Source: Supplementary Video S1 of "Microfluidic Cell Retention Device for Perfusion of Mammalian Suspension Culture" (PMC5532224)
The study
The authors build a membrane-less spiral microchannel device, based on inertial (size-dependent hydrodynamic) forces, intended for perfusion culture of suspended IgG1-producing Chinese hamster ovary (CHO) cells. They test its cell retention, biocompatibility and scalability.

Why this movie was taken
It belongs to the description of how the device works. CHO cells (mean diameter about 17.7 µm) enter one inlet, randomly dispersed, and pass along a spiral channel of trapezoidal cross-section (600 µm wide, 80 µm deep at the inner side, 130 µm at the outer) to two outlets. High-speed camera on an inverted microscope; greyscale, no fluorescent marker is mentioned. After a title card, the view shows the channel bifurcation, labelled inner outlet (retentate) and outer outlet (permeate), and a second stretch of channel below, probably another loop. Printed labels: 11 million cells/mL, viability 97%, input flow 1 mL/min, playback 1/1280 of real speed. Scale bar 500 µm. No clock; the frame interval is not given.

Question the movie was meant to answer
How are the cells distributed across the channel width, and how do they divide between the two outlets?

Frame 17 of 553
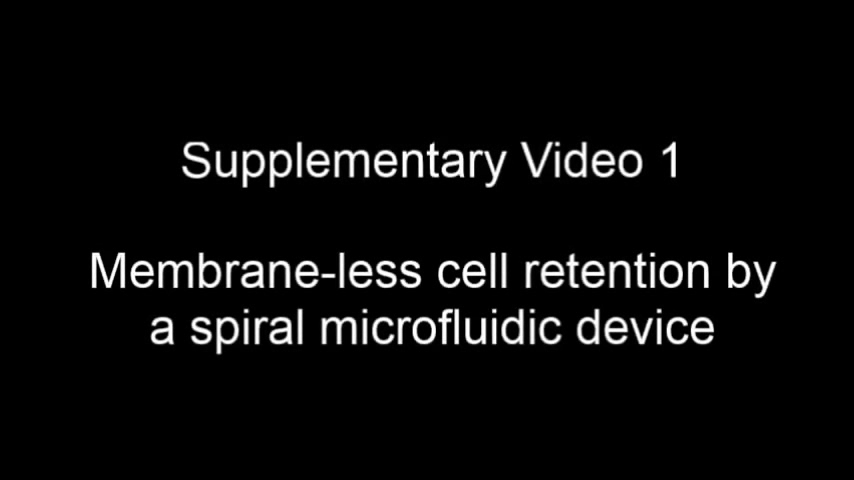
The system is a dense suspension of CHO cells, a mammalian production line secreting IgG1 into its medium. Perfusion culture must renew medium and harvest soluble antibody while keeping the living producers, and membrane filters doing this job tend to foul. Here the cells' own size should do the sorting. In curved channels generally, shear-gradient and wall lift push cells toward preferred positions, while secondary Dean vortices sweep them across the width. Cells of about 17.7 µm span roughly a fifth of the 80 µm inner depth, so lift should hold them near the inner wall, while antibody and perhaps small debris, too small to be focused, follow the fluid into both outlets.

At 1 mL/min the mean speed is about 0.26 m/s, and 11 million cells/mL means roughly 180,000 cells pass each second, filling about 3% of the volume. Neighbours may therefore collide and broaden the focused band, so the test is whether cells still stay inward and leave by the retentate outlet, sparing the permeate. Viability of 97% implies mostly intact, full-sized cells.

Only the title card is showing, naming membrane-less retention, so no cells are visible and their distribution is still unknown.

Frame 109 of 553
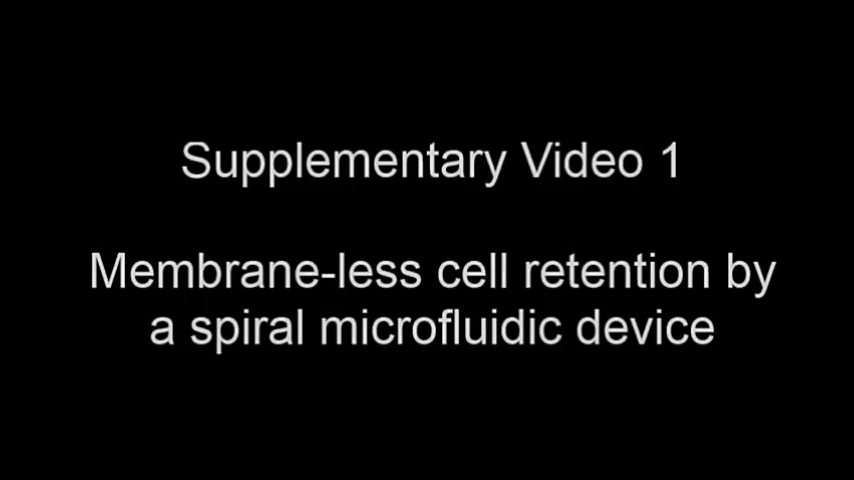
The CHO cells are still out of view, because the title card persists and only its lettering begins to fade, so this interval says nothing yet about where the cells travel or which outlet they take. The expectation of inward focusing remains untested.

When the channel appears, the slowed playback will matter for reading the cells. At the mean speed worked out earlier, a cell covers the 500 µm of the scale bar in about 2 ms, which 1/1280 playback would stretch to roughly 2.4 s. That should be slow enough to see whether individual cells hold their position across the width as they approach the bifurcation. Each cell would spend so little time in this view that growth or division could not alter its position, so any ordering seen should reflect hydrodynamic forces acting on cell size, plus collisions between neighbours.

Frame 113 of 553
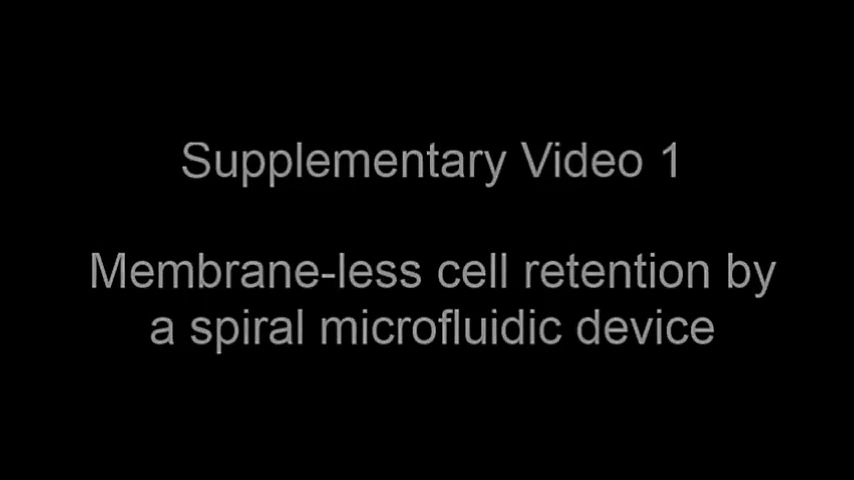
The CHO cells are still not visible: the title is only fading out, so this interval adds no evidence about their distribution or how they divide between the outlets.

One consequence of focusing is worth having in mind before they appear. At 11 million cells/mL, evenly dispersed cells would sit about 45 µm apart centre to centre, some two and a half cell diameters. If lift and Dean flow gather them into, say, the inner third of the width, their local volume fraction would rise from about 3% to roughly 10%, so focusing itself would crowd them. I would therefore expect a broad, jostling band rather than single file, and retention would probably depend on whether its outer edge stays on the retentate side of the split. That remains a prediction until the bifurcation is shown.

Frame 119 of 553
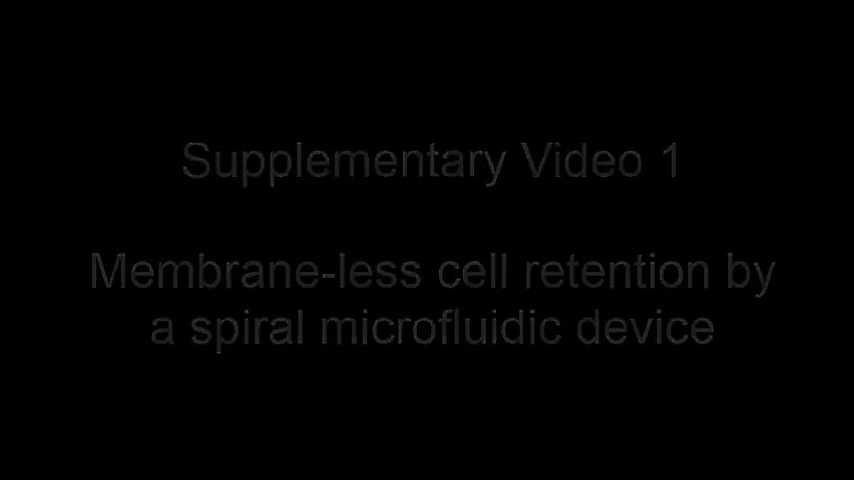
The CHO cells have still not come into view. The title has almost faded out, so this interval neither supports nor weakens the prediction of a broad band held near the inner wall.

When the cells do appear, their spread in size will matter. In inertial flows generally, lift rises much more steeply with particle diameter than Dean drag does, so large cells, including those swollen before mitosis, should be held most firmly. Small, shrunken dying cells would probably be the likeliest to stray into the permeate. At 97% viability such cells should be few, so many strays would point instead to crowding or incomplete focusing.

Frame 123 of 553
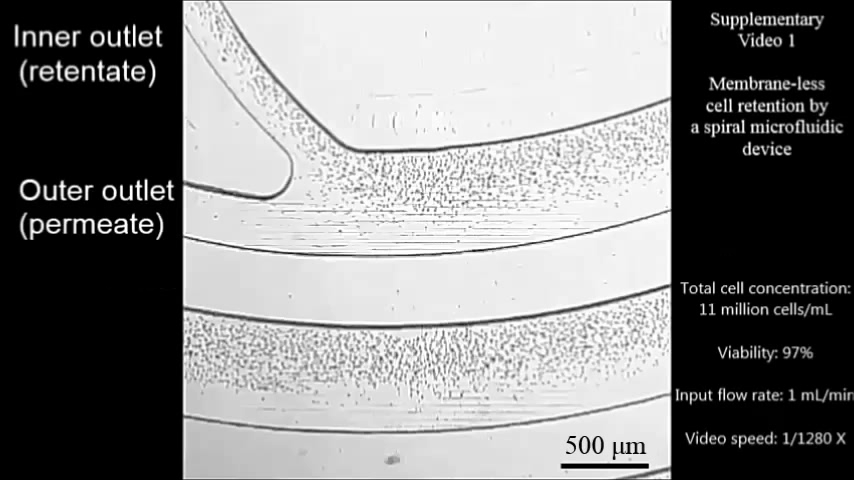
The CHO cells finally appear, already gathered toward the inner wall, and the retentate outlet takes most of them. A dense, disordered band fills roughly the inner 60% of the width and continues into the inner branch. The outer part of the channel and the permeate branch hold only scattered cells. The thin streaks there resemble marks outside the channel and are probably not cells.

The neighbouring loop, presumably upstream, shows a similar band, so the cells had probably focused before reaching the split. Lift balanced against Dean drag would explain this, with the deeper outer side left as nearly cell-free medium that could carry antibody out.

The band is broad, as predicted, but wider than the inner third I assumed. Local volume fraction is therefore nearer 5–6% than 10%. Crowding probably helps spread it, though cells at different depths also overlap in projection. One frame cannot yet show individual paths.

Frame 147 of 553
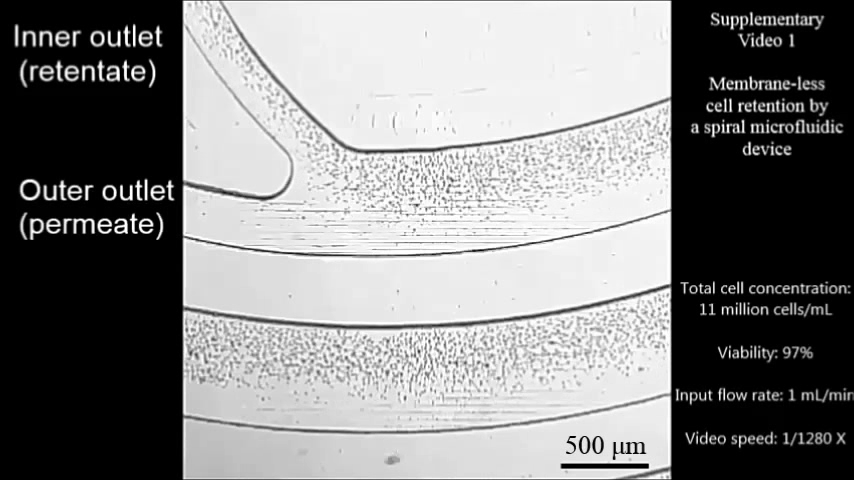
The CHO cells keep streaming toward the bifurcation while the band as a whole stays near the inner wall, so its position is a steady balance of forces rather than a lucky arrangement in one frame. One darker body near the outer edge of the band, perhaps a clump or doublet, advances about 100 µm over the last third of the interval with little visible drift across the width. This fits a cell population near its lateral equilibrium, where lift and Dean drag roughly cancel. If that body is oversized, its outward position would not fit a simple rule that bigger means further inward, so neighbours may be jostling it.

Cells in the other loop move the same way, which supports its being upstream. The thin outer streaks stay put while the cells pass, confirming they are not cells.

Most cells turn into the retentate branch, but retention is not complete: four cell-sized bodies drift along the mouth or interior of the permeate branch, mostly near the divider. They advance less than 100 µm, several times slower than the band, so little fluid seems to leave that way.

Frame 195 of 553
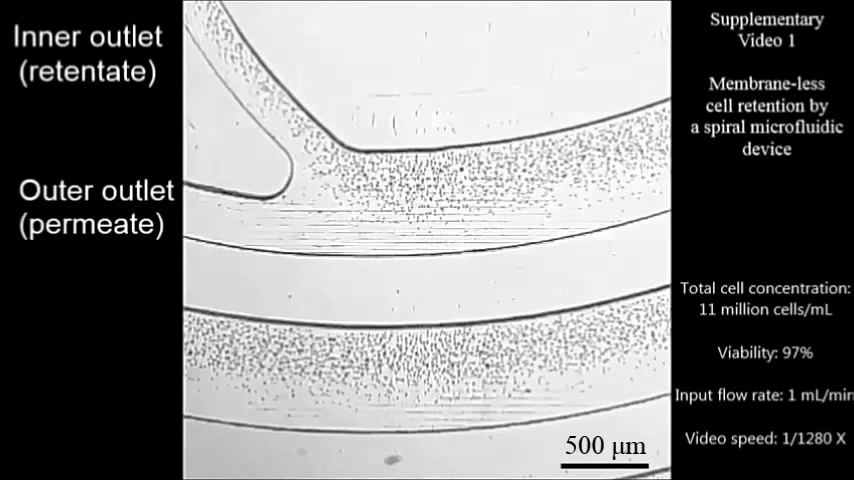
One cell is now caught at the point where the flow divides. It drifts in from the sparse outer fringe, reaches the divider near frame 175 and almost stops, creeping along its rounded tip, so it must lie on nearly the last streamline separating retentate from permeate. The other CHO cells remain focused and stream into the retentate branch along the inner side, while a few bodies continue slowly down the permeate branch.

In the neighbouring loop, a dark body, probably a clump or large cell, travels downstream well outside the dense band, roughly 400 µm from the inner wall, with no clear inward drift. Like the earlier one, it weakens a strict "bigger means further inward" rule; it may be irregularly shaped, or migrating too slowly to show here.

Cells midway along both stretches look darker and elongated across the flow. Because this appearance stays in place as cells pass through, it is probably optical, and neither shear deformation nor local accumulation should be inferred from it.

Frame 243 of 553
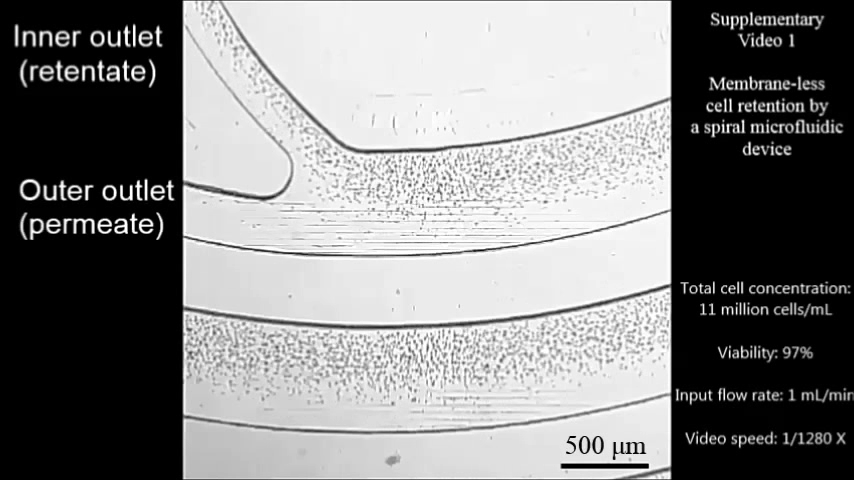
The cell stalled at the divider escapes into the retentate: it rounds the tip and accelerates inward between frames 218 and 237, drawn by the faster inner branch. Others have crossed to the far side of the same dividing streamline. Two bodies creep along the divider's permeate wall, and another from the outermost fringe moves into the permeate branch farther from the wall. Leakage therefore occurs, although the band itself keeps its width and position and feeds the retentate.

At the split, the band bends with the fluid into the inner branch and stays along its inner wall, leaving a sparser strip beside the divider. That strip suggests the retentate also draws cell-poor medium, a margin that absorbs jostling at the band's edge but would return some antibody to the culture.

The large dark body in the neighbouring loop advances roughly 600 µm further, still about 400 µm from the inner wall. Any inward migration of that body must therefore be slow compared with its downstream travel.

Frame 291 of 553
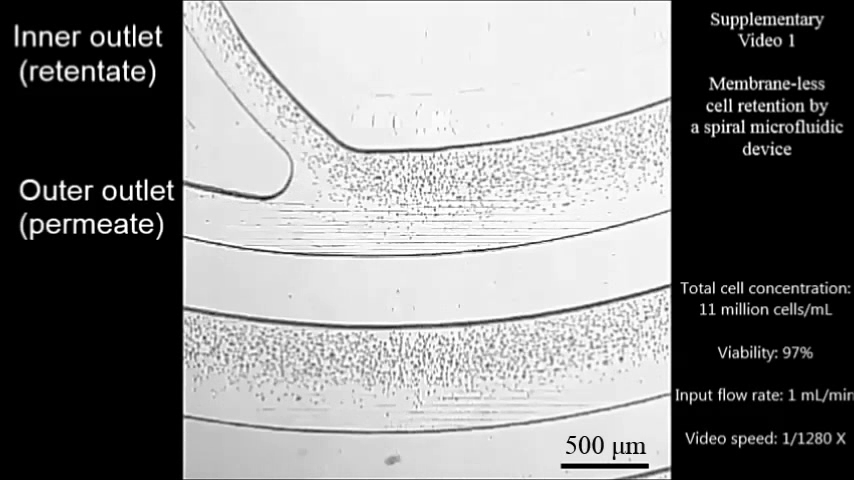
The CHO cells hold the same broad inner band in both stretches and still turn into the retentate branch. Individual cells are replaced, but the band's outer edge does not advance, so lift and Dean drag still appear to offset the spreading caused by crowding.

A loose fringe of cells persists outside the dense band just upstream of the split. These may be smaller cells, cells pushed out by neighbours, or cells still migrating inward; size cannot be judged reliably here. The farthest out are lost: one is now well inside the permeate branch, and a second crosses from the outermost fringe into its mouth. Both had travelled close to the outer wall, unlike the cell that rounded the divider, so lateral position at the split seems to decide a cell's outlet.

If the movie plays at an ordinary 25–30 frames per second, roughly 230–280 cells pass during this interval. One or two entries would then be well under 1%, too few to measure efficiency from this interval alone.

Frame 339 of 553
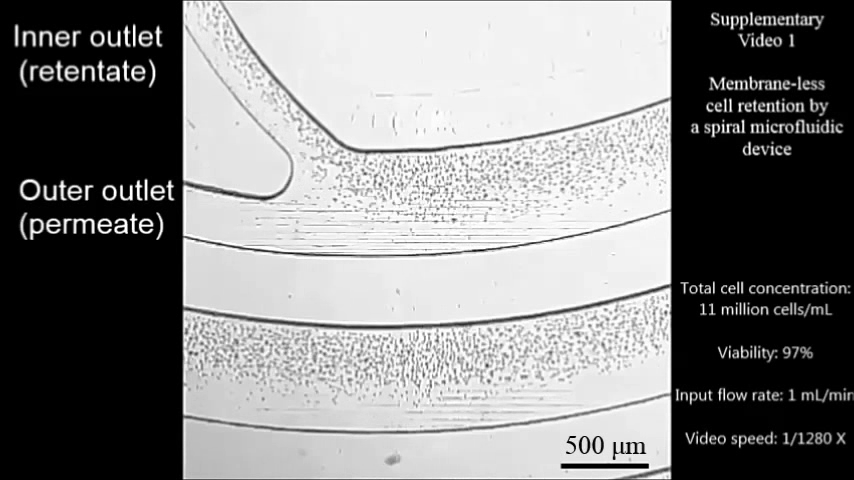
The CHO cells keep their inward distribution and still stream into the retentate branch, while the outer fringe becomes slightly richer. Cells in the inner band advance about 40 µm between successive camera images, and a dark body at the outer edge about 57 µm. At 30 frames per second playback these are about 0.32 and 0.46 m/s, faster than the channel's mean flow. That is expected if cells are carried away from the slow layers along floor and ceiling and the deeper outer side flows faster, and it shows no adhesion or stalling there.

Cells in the last stretch look more loosely packed, with a more ragged outer fringe, than those in the presumed upstream loop. Focusing therefore does not visibly tighten over the last turn, as expected if the population is already near a crowded equilibrium. The loop nearer the spiral's centre curves more tightly, so slightly stronger Dean drag may loosen the fringe, although different cells or depth overlap could also explain it.

A slow trickle of bodies continues into the permeate, each arriving from the outermost fringe.

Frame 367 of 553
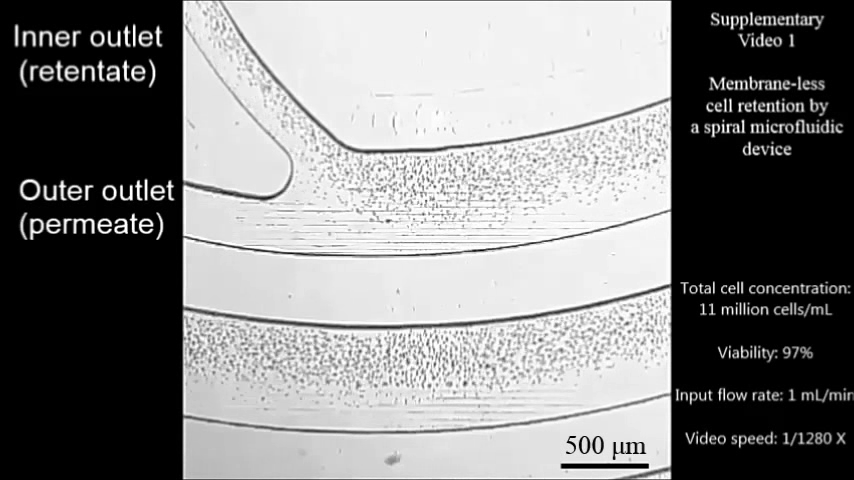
The CHO cells keep the same broad inner distribution in both stretches and still feed mainly into the retentate branch. Individual cells are replaced as the suspension flows, but the band shows no sustained widening or shift, so focusing remains in dynamic balance.

The sparse fringe before the split reaches roughly two thirds of the way across the channel, with occasional cells farther out. A dark body at its edge, possibly a large cell or doublet, moves downstream without obvious inward drift. For such cells to be retained, they must lie inward of the streamline where fluid divides between the branches. The retentate would then have to draw a large share of the flow, returning antibody-bearing medium along with the cells. In this device its flow has been reported at up to 4.5 times the permeate flow (PMC8470376). Shifting that division inward would probably harvest more medium but lose fringe cells. Three bodies that had travelled beyond that line are now moving slowly through the permeate branch or its mouth, so the trade-off is already visible.

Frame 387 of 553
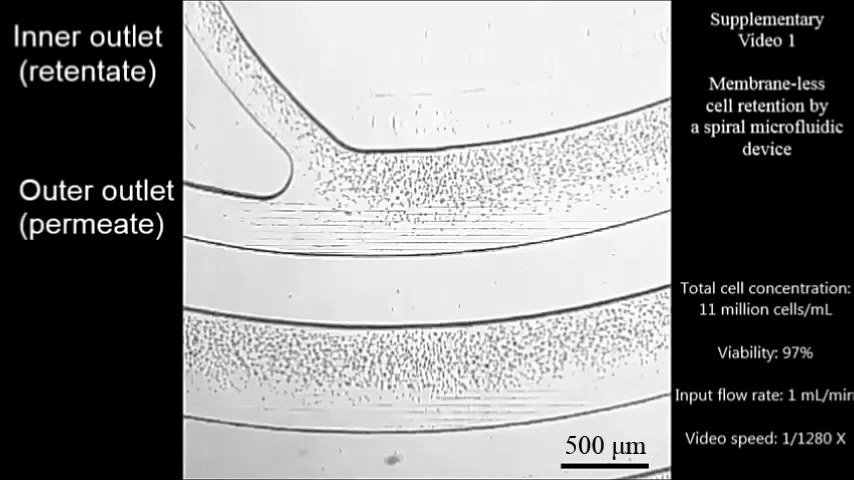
The fluid approaching the split now seems to be drawing an outlying cell back toward the retentate. The dark body from the last note, a large cell or doublet at the outer edge of the fringe, travels about 200 µm downstream and ends roughly 40 µm farther from the outer wall than it began. It shows inward drift only here, where the inner wall turns away and the flow fans out, so it is probably following streamlines bending into the inner branch. Lift toward a new equilibrium could contribute, but one trajectory cannot separate the two.

Its destination is still open, because it remains upstream of the divider.

The rest of the population holds the same broad inner band in both stretches and feeds the retentate. Three bodies move slowly down the permeate branch, and another cell, much nearer the outer wall than the dark body, approaches the split without turning inward.

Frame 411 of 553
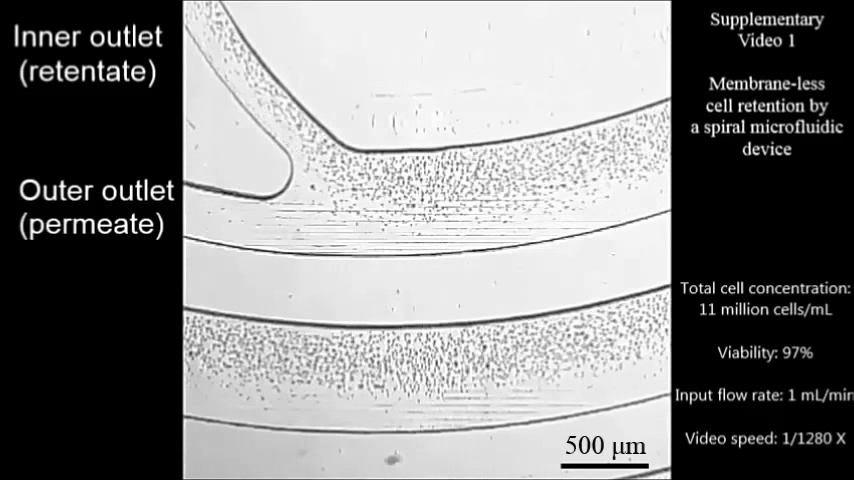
The outlying dark body now turns decisively toward the retentate. Followed without a break from the previous interval, it swings inward past the divider's tip, about 140 µm away from it by frame 410, and heads into the inner branch. It had ridden roughly two thirds of the way across the channel, so the retentate collects cells from well beyond the dense band. A cell much nearer the outer wall does the opposite and keeps to the outer side of the divider, while three earlier bodies continue down the permeate branch. The streamline that divides the fluid must therefore run between them, at roughly four fifths of the width.

The other CHO cells remain focused toward the inner wall. The fringe in the final stretch looks patchy, with loosely spaced cells outside the dense band. Such unevenness suggests that individual cells or small groups travel outside the band, perhaps displaced by crowding. They could also be smaller cells or cells at another depth, where Dean flow carries them differently. The neighbouring loop shows no sustained shift.

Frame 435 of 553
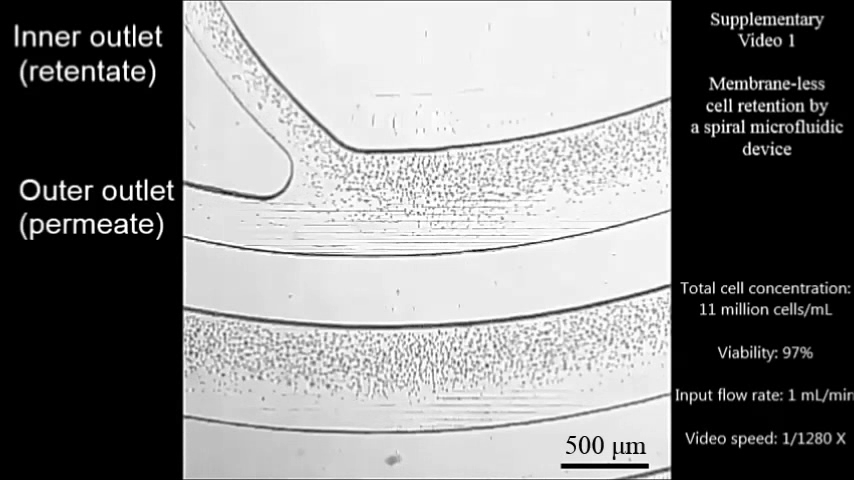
The large dark body passes the divider into the retentate, so even an outlying cell is kept if it lies inside the dividing streamline. The CHO cells in the band are still held toward the inner wall and stream the same way. Two further bodies from the outer fringe enter the permeate branch and drift along it slowly.

New cells keep replenishing the sparse fringe just before the split. A denser patch within it is carried downstream with the flow, as expected if uneven groups of cells arrive outside the band. A strip midway along the stretch also stays brighter in contrast while cells pass through it, so part of the fringe's patchy look is optical and fixed. The true fringe therefore probably extends farther upstream than it appears to, and its density varies in travelling groups on top of that.

The neighbouring loop's denser band shows no sustained change.

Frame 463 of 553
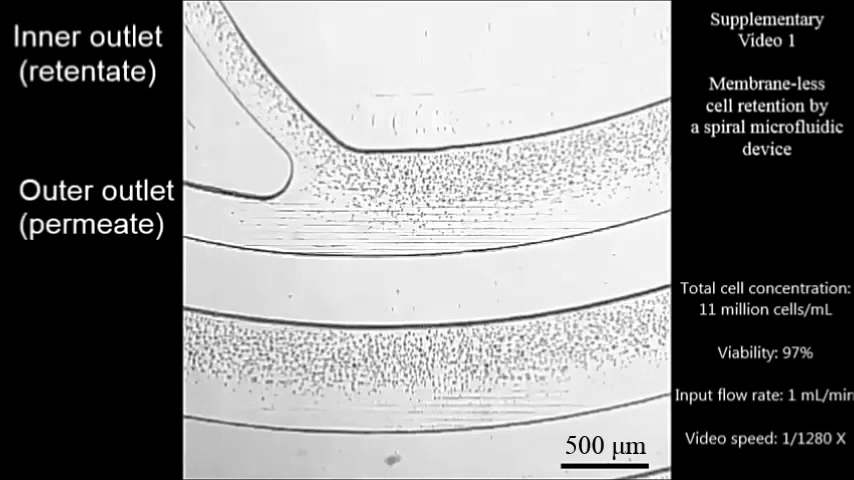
The CHO cells keep the same broad inner band and still stream into the retentate, with individual cells replaced but no sustained shift in either stretch. Isolated cells just outside the dense band can be followed from far upstream of the split, holding their place across the width as they travel. This favours the idea that outlying cells arrive already displaced rather than being pushed out beside the bifurcation, although optical contrast still affects where they show.

The evidence accumulates slowly in real terms. If playback is about 30 frames per second, all the flow seen so far lasts only about 9 ms and carries roughly 1,600 cells. About ten cell-sized bodies have entered the permeate in that time, near 0.6%; the streaks could hide a few more. Three leave the view now and two remain in the branch. So strong but incomplete retention is shown on the timescale of cell transit, while fouling, delayed cell damage and antibody output remain beyond this movie's reach.

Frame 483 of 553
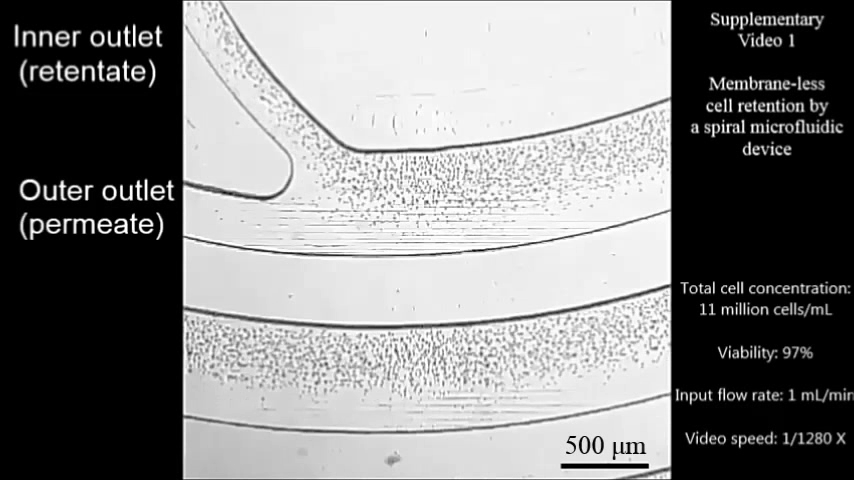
The CHO cells keep the same inner band and still enter the retentate branch. The sparse fringe is most conspicuous in the strip just before the split and thins gradually upstream, but its upstream part is no fuller than in the previous interval. The fringe is therefore not spreading back along the channel; the patch seen here came down with the flow and is darkened by the local optics. Its gradual tapering agrees with many outlying cells reaching the bifurcation already displaced.

Crowding, size differences or incomplete focusing could each produce such a fringe, and cell size is not resolved well enough to choose. The outer edge in the neighbouring loop is also ragged, without a sustained shift.

Two bodies continue slowly down the permeate branch, side by side, and I can see no new one entering behind them. Loss is therefore intermittent, as expected if it depends on the occasional cell in the outermost fringe.

